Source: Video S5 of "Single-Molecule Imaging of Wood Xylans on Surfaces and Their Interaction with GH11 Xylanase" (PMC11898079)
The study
The authors use high-speed atomic force microscopy (HS-AFM) in liquid to image wood xylans on surfaces of different charge, and test how a xylan-backbone-cutting enzyme acts on them.

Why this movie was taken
It films individual beechwood xylan (BEX) macromolecules adsorbed on bare, negatively charged mica, with GH11 endo-1,4-β-xylanase from Neocallimastix patriciarum (11.8 nM) added. Video S4 is the birchwood counterpart and looks like the same kind of sample, so the xylan source rests on file order. No cells and no fluorescent labels: tapping mode in 100 mM sodium phosphate buffer, pH 6. Colour is height, from black (0) to white (just over 3 nm). Single panel, axes in nm, field about 200 × 120 nm. The printed clock runs from 0 to 111 s; the paper does not say when enzyme was added relative to 0 s. The scanning tip itself may disturb molecules.

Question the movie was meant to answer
How does the xylanase behave around individual xylan macromolecules on mica, and what, if anything, happens to the chains over time?

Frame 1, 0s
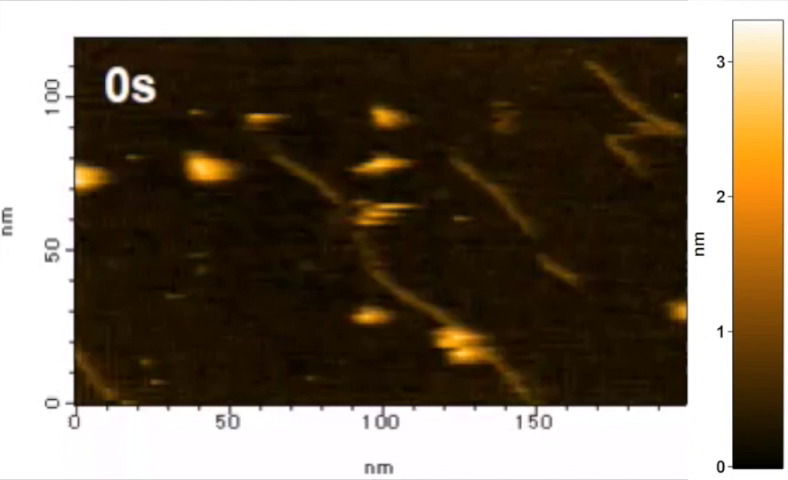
The system is a polysaccharide and the enzyme that cuts it. Beechwood xylan is a β-1,4-linked xylose backbone carrying acidic methylglucuronic acid side groups. GH11 xylanase is a small globular protein that holds several xylose units in a narrow cleft, where two glutamates hydrolyse an internal bond; it needs about three consecutive unsubstituted xyloses (PMC6208967). The experiment asks whether it can do this on chains lying on mica, where the surface may hide bonds or trap the enzyme.

At 0 s the xylan lies as extended, gently curved strands under about 1 nm high, consistent with single chains or very thin bundles. The longest spans over 100 nm, at least 200 xylose units if fully stretched, and runs out of the field, so only its upper end can be judged. Most strands run in a similar direction, as they do in the study's movie of xylan on mica without enzyme, so the mica lattice or the scan probably helps orient them.

The 2–3 nm globules are most likely xylanase, although the xylan-only movie also holds a few tall mobile bodies, so no single one is certain. Two sit on the lower part of the long strand and another lies at an interruption midway along it, while others rest on bare mica, so surface adsorption competes with substrate binding. Their ragged, streaked outlines suggest movement during the scan.

A neighbouring strand is already split into two nearly collinear pieces about 8 nm apart. That could be earlier cleavage, two separate molecules, or a loosely held stretch the tip missed.

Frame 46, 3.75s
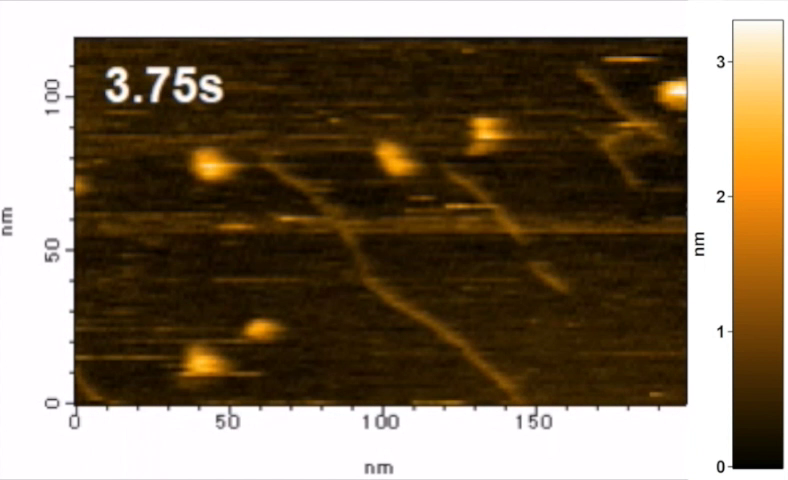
The xylanase molecules repeatedly meet the xylan and leave again, without visibly cutting it in these few seconds. The pair on the lower part of the long strand shifts by 0.75 s toward the point where the strand leaves the field and is later gone. Two more globules sit at or beside its middle at 3.25 s and have left by 3.75 s, with intact strand where they lay. Others linger, notably one on mica near the strand's upper end, so surface residence varies widely. Identities cannot be followed reliably between scans.

The interruption midway along the long strand was not a lasting cut: that stretch becomes continuous, wavers, then is continuous again. It is probably a loosely adsorbed segment moving between contacts, perhaps nudged by enzyme or tip. The neighbouring strand's gap persists without widening.

Contact therefore need not mean hydrolysis: mica may block the enzyme's cleft, or side groups may make the site unsuitable. A single cut with both ends still adsorbed could also go unseen.

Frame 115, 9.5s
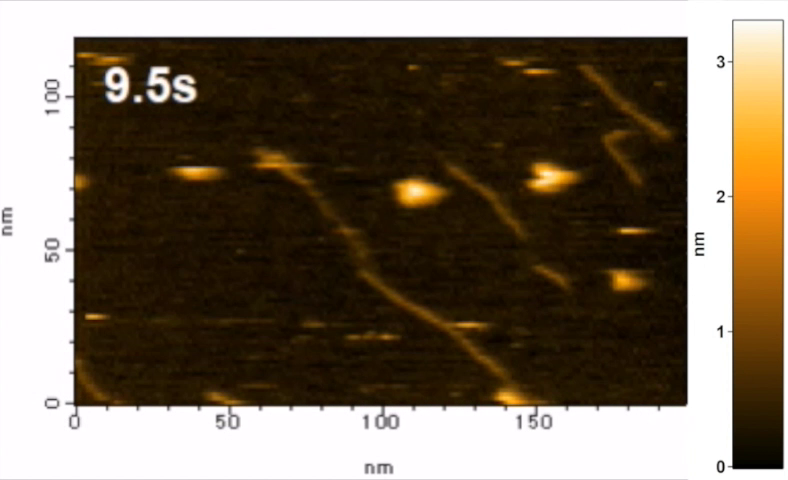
The xylanase keeps sampling the xylan, but the chains come through with no lasting loss, so over these seconds brief contact remains more common than visible cutting. At 6.75 s one enzyme sits at the gap in the neighbouring strand; by 7.5 s it has left, and both pieces keep their length and spacing. That was the likeliest place for an end to be trimmed or freed.

Some enzyme molecules are held by the mica rather than by the substrate. One beside the neighbouring strand shifts by 4.75 s, then stays almost still through 9.5 s. Another, near the long strand's upper end, holds through 9.25 s; at 9.5 s only a thin slice of it is recorded and the strand's tip has become taller, so it probably left mid-scan and may have moved onto the chain.

The long strand's middle segment frays and breaks up at several moments, yet is continuous again at 9.5 s, while its lower half barely moves. This supports uneven anchoring, although enzyme or tip forces could add to the motion.

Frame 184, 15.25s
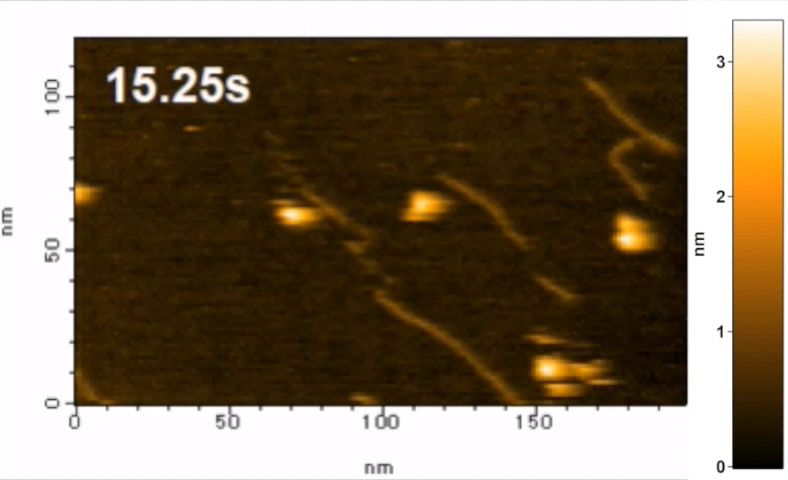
A xylanase now stays beside the long xylan strand instead of leaving at once, and the chain around it loosens. Enzymes touch the strand's upper part at 9.75 s and its tip from 10.25 s. At 11 s one lies against the upper part while another is still at the tip, so the molecule that stays did not simply slide down from the tip. It keeps that place within a few nanometres through 15.25 s.

At 14.25 s the strand below this enzyme is still traceable. By 15.25 s the upper stretch has shifted away from the globule and breaks into short pieces toward the middle, while the lower half remains intact. A cut could have freed this segment, but so could weak anchoring or pushing by enzyme or tip, and earlier breaks here healed.

Contact elsewhere stays brief: one enzyme on the lower half at 13.25 s is gone in the next scan, leaving continuous xylan. The neighbouring strand's gap narrows slightly at 13.25 s and reopens, favouring a poorly held connection over a clean cut. The enzyme beside it barely moves, still held by mica.

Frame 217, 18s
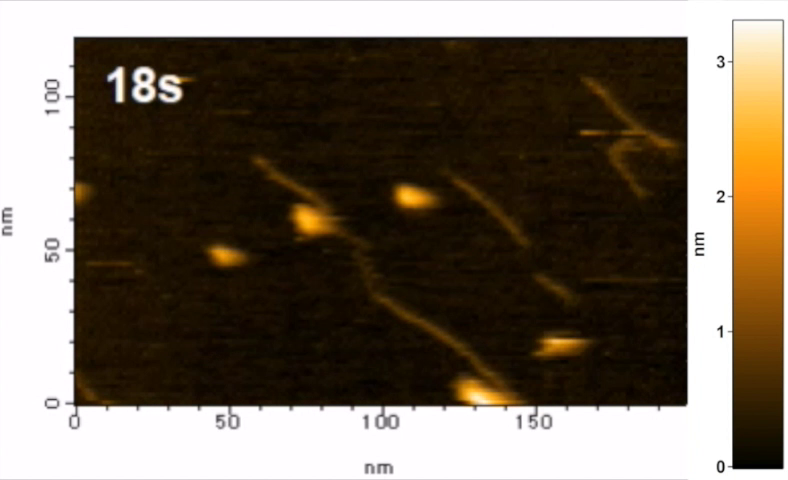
The lingering xylanase shifts along the long xylan strand and comes back, so it is loosely tethered rather than travelling. By 15.5–15.75 s it sits about 7–8 nm closer to the strand's upper tip than at 14.5 s; by 17.5–18 s it has returned to its former place. The mica-held enzyme beside the neighbouring strand moves about 5 nm over the same seconds in a different direction, so shared drift does not explain it. One-dimensional diffusion, short rebinding hops, or loose chain and enzyme moving together would fit; directed, processive cutting would not reverse.

The upper stretch that had broken up is traceable again, reaching past the enzyme to a distinct tip at 18 s. This weakens the idea that a cut freed it. The middle remains thin and wavering, so it is probably still weakly anchored.

Another xylanase reaches the lower half where it leaves the field at 17 s and stays through 18 s, without visibly severing the part in view. Other enzymes reposition on mica near the neighbouring strand's shorter piece, whose length and gap hardly change.

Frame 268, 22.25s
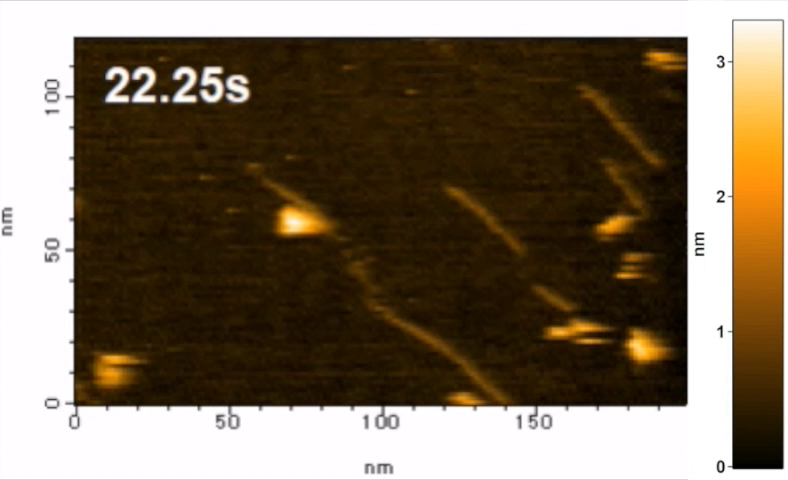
A xylanase now stays lodged on the upper part of the long xylan strand, wandering only a few nanometres from 18 to 22.25 s and making no net progress along it. That argues against processive travel. The chain remains traceable on both sides, so long residence is not producing an obvious cut; the enzyme may be bound unproductively or held partly by mica.

Enzymes also visit the neighbouring strand's gap: at 20.75 s one lies in it and another beside the shorter piece. By 22.25 s both have left the gap, whose edges have hardly retreated. The mica-held enzyme beside this strand becomes small and streaky from 21.25 s and is gone by 22 s, so its long surface adsorption was reversible.

The clearest change is in the bent chain at the far side. Its hooked link to the adjoining strand fades at 18.5 and 20 s and re-forms each time. After enzymes touch the adjoining strand at 21.5 s, the hook is gone at 22.25 s, leaving a straight segment with an enzyme near its lower end. Cleavage is possible, but the earlier lapses make detachment or displacement likelier.

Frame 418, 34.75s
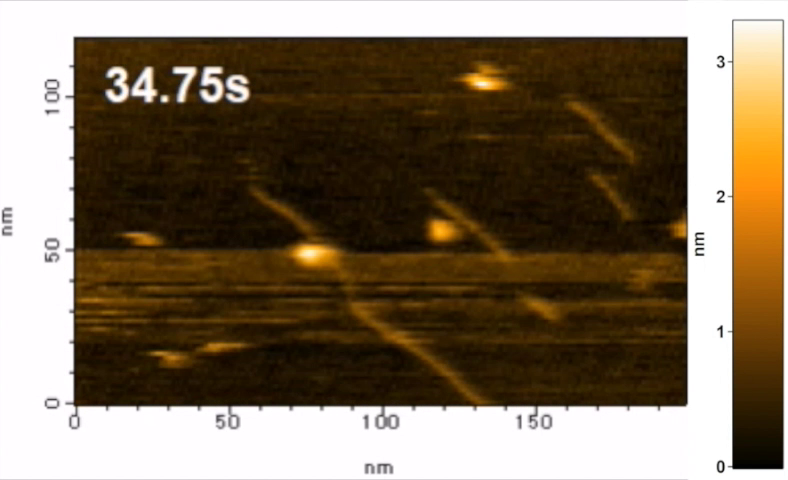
The lodged xylanase keeps its hold on the long xylan strand for over 12 s, while other enzymes exchange around it. When several crowd it at 24.25–24.75 s it shifts about 5 nm aside, then returns to its place by 26 s after they move off, so this molecule is unusually well retained, probably by contacts with both chain and mica. By 34.75 s it lies about 7 nm closer to the middle, beyond the field drift. A pause followed by a short move suits hopping or loose chain movement better than steady processive travel, although a scan disturbance crosses the enzyme in this frame.

The main change is at the far side. The hook that had vanished re-forms at 23.5–24.5 s and returns repeatedly, which weakens the suggestion that its loss meant cleavage. Enzymes then lie along the upper segment at 27–27.25 s, and by 27.5 s the stretch that ran past the junction has drawn back by about 5 nm; the segment, about 38 nm long before, stays near 30 nm through 34.75 s. A piece may have been cut away, or the chain's slack may have shifted into the bend or lifted off the mica.

The long strand's middle fades again at 32.75 s and returns at 34.75 s, with no lasting cut. The neighbouring strand's gap narrows at 28.5 s, then reopens, again favouring a mobile connection; from 33.25 s a xylanase rests beside its longer piece.

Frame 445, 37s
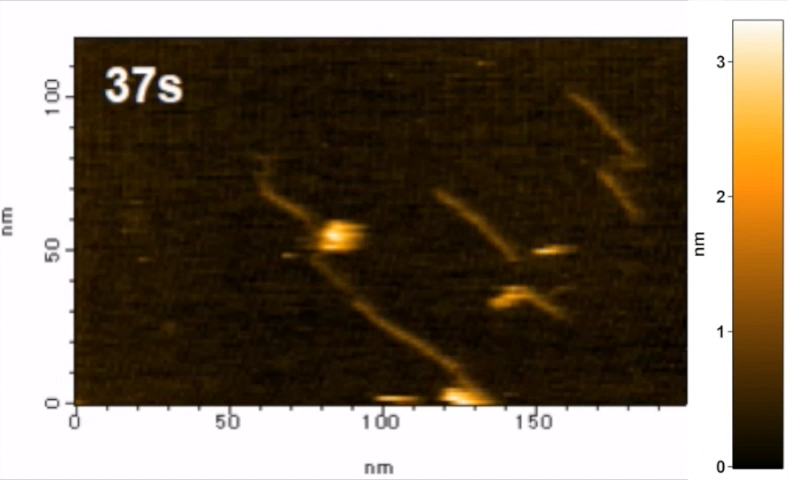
The xylanase lodged on the long xylan strand stays put until 36.25 s, then the weakly anchored middle of the chain rearranges around it. Between 36.25 and 37 s the kinked stretch below it swings about 10 nm sideways and smooths out, leaving the enzyme on the opposite side of the chain and shifted by about 9 nm, more than the field. Enzyme and slack xylan probably slipped to new mica contacts together. Any break beneath the enzyme would be hidden, so a cut remains possible but unproven.

At 35.5 s a second enzyme-like body adjoins it; at 35.75 s a thin side projection, either loose xylan or a moving enzyme, appears briefly. Another xylanase reaches the lower half where it leaves the field by 35.5 s and stays, with the visible chain intact.

The neighbouring strand's gap narrows at 35.5 and 36.75 s. By 37 s the enzymes beside its longer piece have moved or left, and one probably lies against the shorter piece, which now looks hooked. The far chain's bend returns, further evidence that its two parts are still connected, although the stretch lost beyond the junction does not come back.

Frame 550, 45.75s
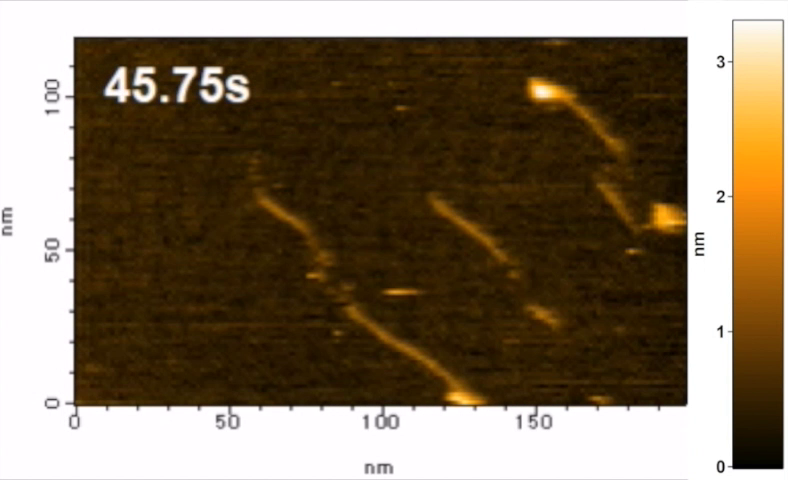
The long-retained xylanase finally leaves the long xylan strand, and the xylan it covered proves to be uncut. It still sits on the chain at 38.5 s, shrinks and streaks at 39.5–39.75 s, and has left by 40.75 s, about 28 s after it settled. A globule lies on the opposite side of the strand at 40–40.5 s and on bare mica farther away by 41.25 s. It could be the same enzyme crossing the chain and hopping off, perhaps helped by the tip. It is shorter than the resident, about 2.1 against 2.8 nm, and a second, equally tall enzyme had come close on the other side by 38.25 s, so identity is uncertain.

With the site exposed, the middle is interrupted at 41 and 42 s but traceable at 41.25 and 42.75 s, so the long stay left no lasting break, consistent with unproductive binding. Other enzymes touch the upper and middle stretch at 45–45.5 s, and at 45.75 s the middle is fragmented with none on it. That suits loose anchoring disturbed by contact, though a new cut cannot be excluded.

Enzymes also exchange on the lower half, one resting where it leaves the field from 43.25 s. The neighbouring strand's shorter piece is straight again by 38.5 s, so its "hook" was probably an enzyme. Another xylanase visits the far chain's upper tip, and that chain's upper segment slides several nanometres outward along its own line while remaining shortened.

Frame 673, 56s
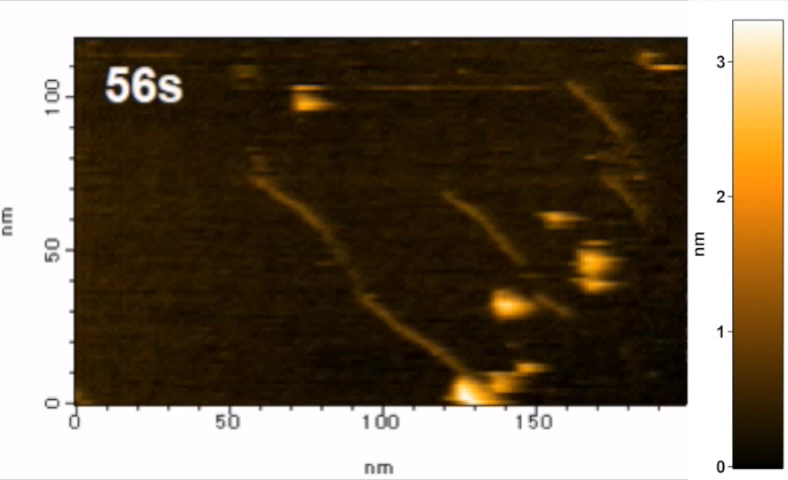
The fragmented middle of the long xylan strand reconnects, so the break at 45.75 s was not a lasting cut. The chain is traceable by 46.5 s and again at 56 s, supporting a weakly adsorbed segment that re-settles on mica. One xylanase rests on bare mica beside the lower half at 48.5–50.75 s while the xylan there is exposed and intact; from 52.25 s an enzyme sits on the strand where it leaves the field and stays through 56 s.

Xylanases now gather around the neighbouring strand's gap. The mica-held enzyme shifts beside the gap at 51.25 s, and at 52.5 s two flank the shorter piece, one touching its lower end; both reposition within seconds. The piece looks reduced at 54.25 s but regains most of its length by 56 s, with an enzyme against its upper end, so trimming is not established. The crowding may reflect mica adsorption as much as attraction to xylan.

The far chain's upper tip loses its enzyme by 46.25 s. Its two segments join at 49.25 s, then their junction loops and blurs, suggesting a mobile tether rather than cleavage. The upper segment has drawn back a little further, to about 27 nm, so slack is still being redistributed or lost.

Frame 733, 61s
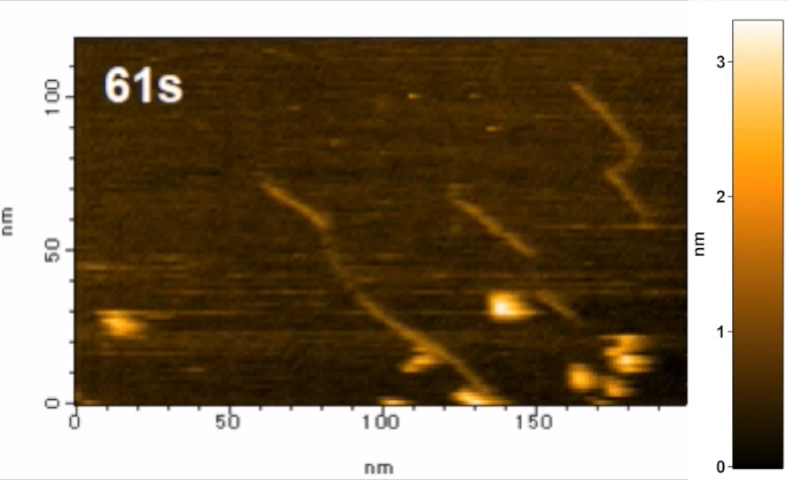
The xylanases keep taking turns at the neighbouring strand's exposed ends, and no end is visibly shortened. One enzyme stays beside the upper end of the shorter piece throughout. That piece curves toward it at 58.5 s but is slightly separate at 59.25 and 61 s, so mica probably holds the enzyme more than the chain does. A second enzyme comes close at 56.25 s, lies against the longer piece's lower end at 57–57.75 s, sits just beside it until 59.25 s and is gone by 60.25 s. At 60.25 s another covers the shorter piece's lower end, which reappears by 61 s at about its former length.

The far chain's two segments, separate in most of these scans and visited by an enzyme near their junction at 56.75 s, are joined by a zigzag link at 61 s. This strengthens the mobile-tether reading over a permanent cut.

The long strand stays traceable, though its middle develops a sharper kink as slack xylan re-settles. An enzyme remains on the lower half where it leaves the field, and another touches that half at 61 s. Unproductive or mica-blocked contact still fits best.

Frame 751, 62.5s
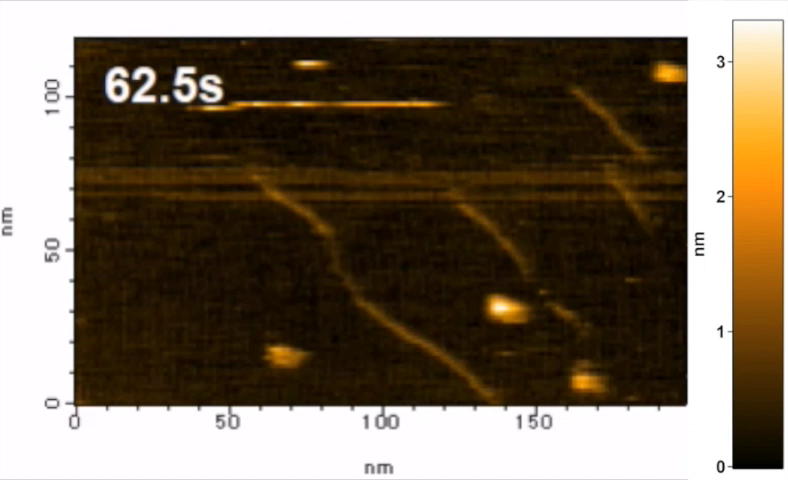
The xylanases thin out around the xylan, and the stretches they uncover are intact, so this round of contact also left no visible cut. The enzyme touching the long strand's lower half has left by 61.5 s. The one at the edge of the field, which had been there about 9 s, shrinks to a partial trace at 61.75–62 s and is gone from view by 62.25 s, exposing continuous xylan. Because the strand runs on beyond the field, that enzyme may have detached or only slipped out of sight. The cluster beyond the neighbouring strand's shorter piece drops to one molecule by 61.25 s, so most of those enzymes were only loosely held. The one beside that piece's upper end hardly moves, consistent with firmer mica adsorption.

The far chain's zigzag link is no longer resolved from 61.25 s. An enzyme reaches its upper tip only at 61.5 s and is gone by 61.75 s, so that visit cannot explain the separation; a mobile tether still fits best. The long strand's middle frays at 62.25 s and is traceable again at 62.5 s, as expected for slack, weakly anchored xylan.

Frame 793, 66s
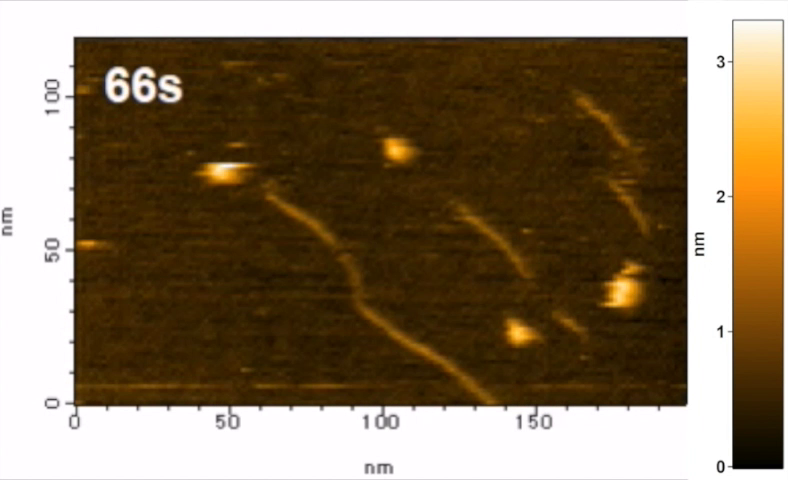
The xylanase beside the neighbouring strand's shorter piece finally leaves its mica site and apparently enters the gap, the most direct test yet of whether these exposed xylan ends are being cut. After holding until 63 s, it shifts onto the shorter piece's end at 63.25–63.5 s, lies between the two pieces at 63.75 s, touching both, and is back on the shorter piece at 64 s; by 64.25 s the gap is empty and two enzymes lie beyond that piece, one perhaps the same molecule. Neither piece has visibly lost length: the shorter one remains about 12–15 nm long from 63 to 66 s. Contact for about a second therefore left no resolvable trimming, though loss of a few xylose units would go unseen.

Other visits end similarly. A streaky, mobile enzyme adjoins the longer piece at 64.75 s, one caps its upper end at 65.25–65.5 s, and that end is exposed again at 66 s. The long strand's middle opens at 64, 65.25 and 65.75 s, the last time with an enzyme close to its upper part, yet is traceable at 66 s, so these too were loosenings rather than cuts. The far chain's looped link returns at 63.25–63.75 s and is lost by 64.25 s, again favouring a mobile tether.

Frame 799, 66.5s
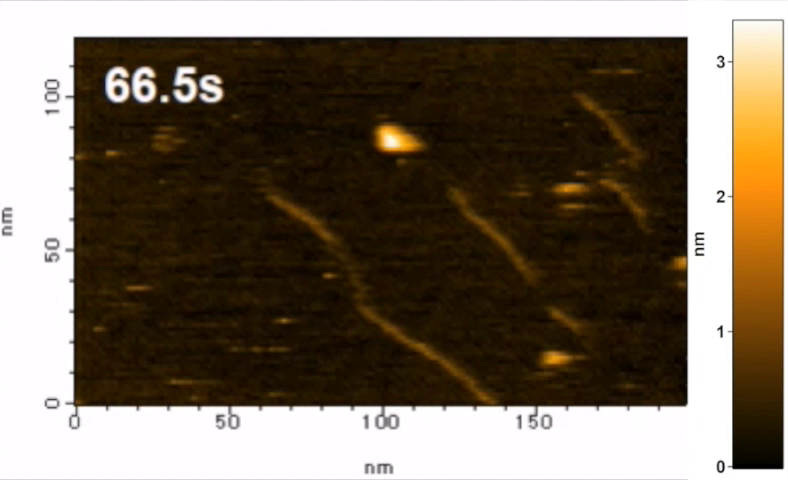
The xylanases are hopping over the mica within single scans, so much of their motion is surface exchange rather than work on the xylan. At 66.25 s the molecule on bare mica between the long and neighbouring strands is replaced by separate slices spread over about 20 nm, as expected if one enzyme, or several, moved between successive scan lines, within tens of milliseconds. By 66.5 s a compact enzyme sits near the original place, either returned or replaced. Tip forces may contribute to these hops.

The visitors leave the chains intact. The enzyme near the long strand's upper tip is gone by 66.25 s, exposing an unshortened end. The one beside the neighbouring strand's shorter piece holds through 66.25 s; by 66.5 s one lies below that piece, whose length is unchanged. The longer piece's upper end reaches slightly farther than at 66 s, the opposite of trimming. The long strand's middle frays again at 66.5 s with no enzyme parked on it, which fits weak anchoring better than a new cut.

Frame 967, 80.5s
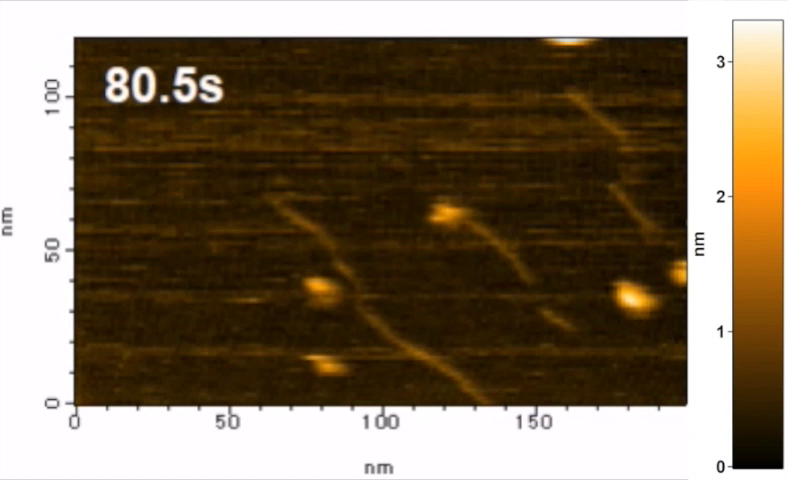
The xylanases keep exchanging between mica and xylan, and about 14 s of further visits leave the long and neighbouring strands close to their former lengths. The clearest test is the long strand's upper tip. An enzyme lies against it at 70.25–71.25 s, one rests on bare mica clear of it from about 72 to 78 s, and a streaky one adjoins it again at 78.25 s. If this is one molecule, it unbinds and rebinds rather than advancing along the chain. Two or three enzymes then crowd the strand's upper half at 78.5–79.75 s, yet by 80.5 s the chain is traceable and its tip exposed, not visibly shortened.

The far chain has the longest contact. An enzyme sits at its junction from 67 to 69.5 s. After it goes, a faint link is seen there at 71.25 s, so that contact did not sever the connection, but the upper segment now ends about 4 nm further back. Trimming is possible; slack moving into the link, or lifting off the mica, would look the same.

The neighbouring strand receives enzymes beside its lower half, near its gap, across its upper part and finally on its upper end, yet the gap does not widen and the shorter piece persists. An enzyme beyond that piece holds one mica site from about 72 to 78 s, away from any resolved xylan, then shifts about 10 nm. Mica probably still competes for the enzyme while limiting productive access to the adsorbed backbone.

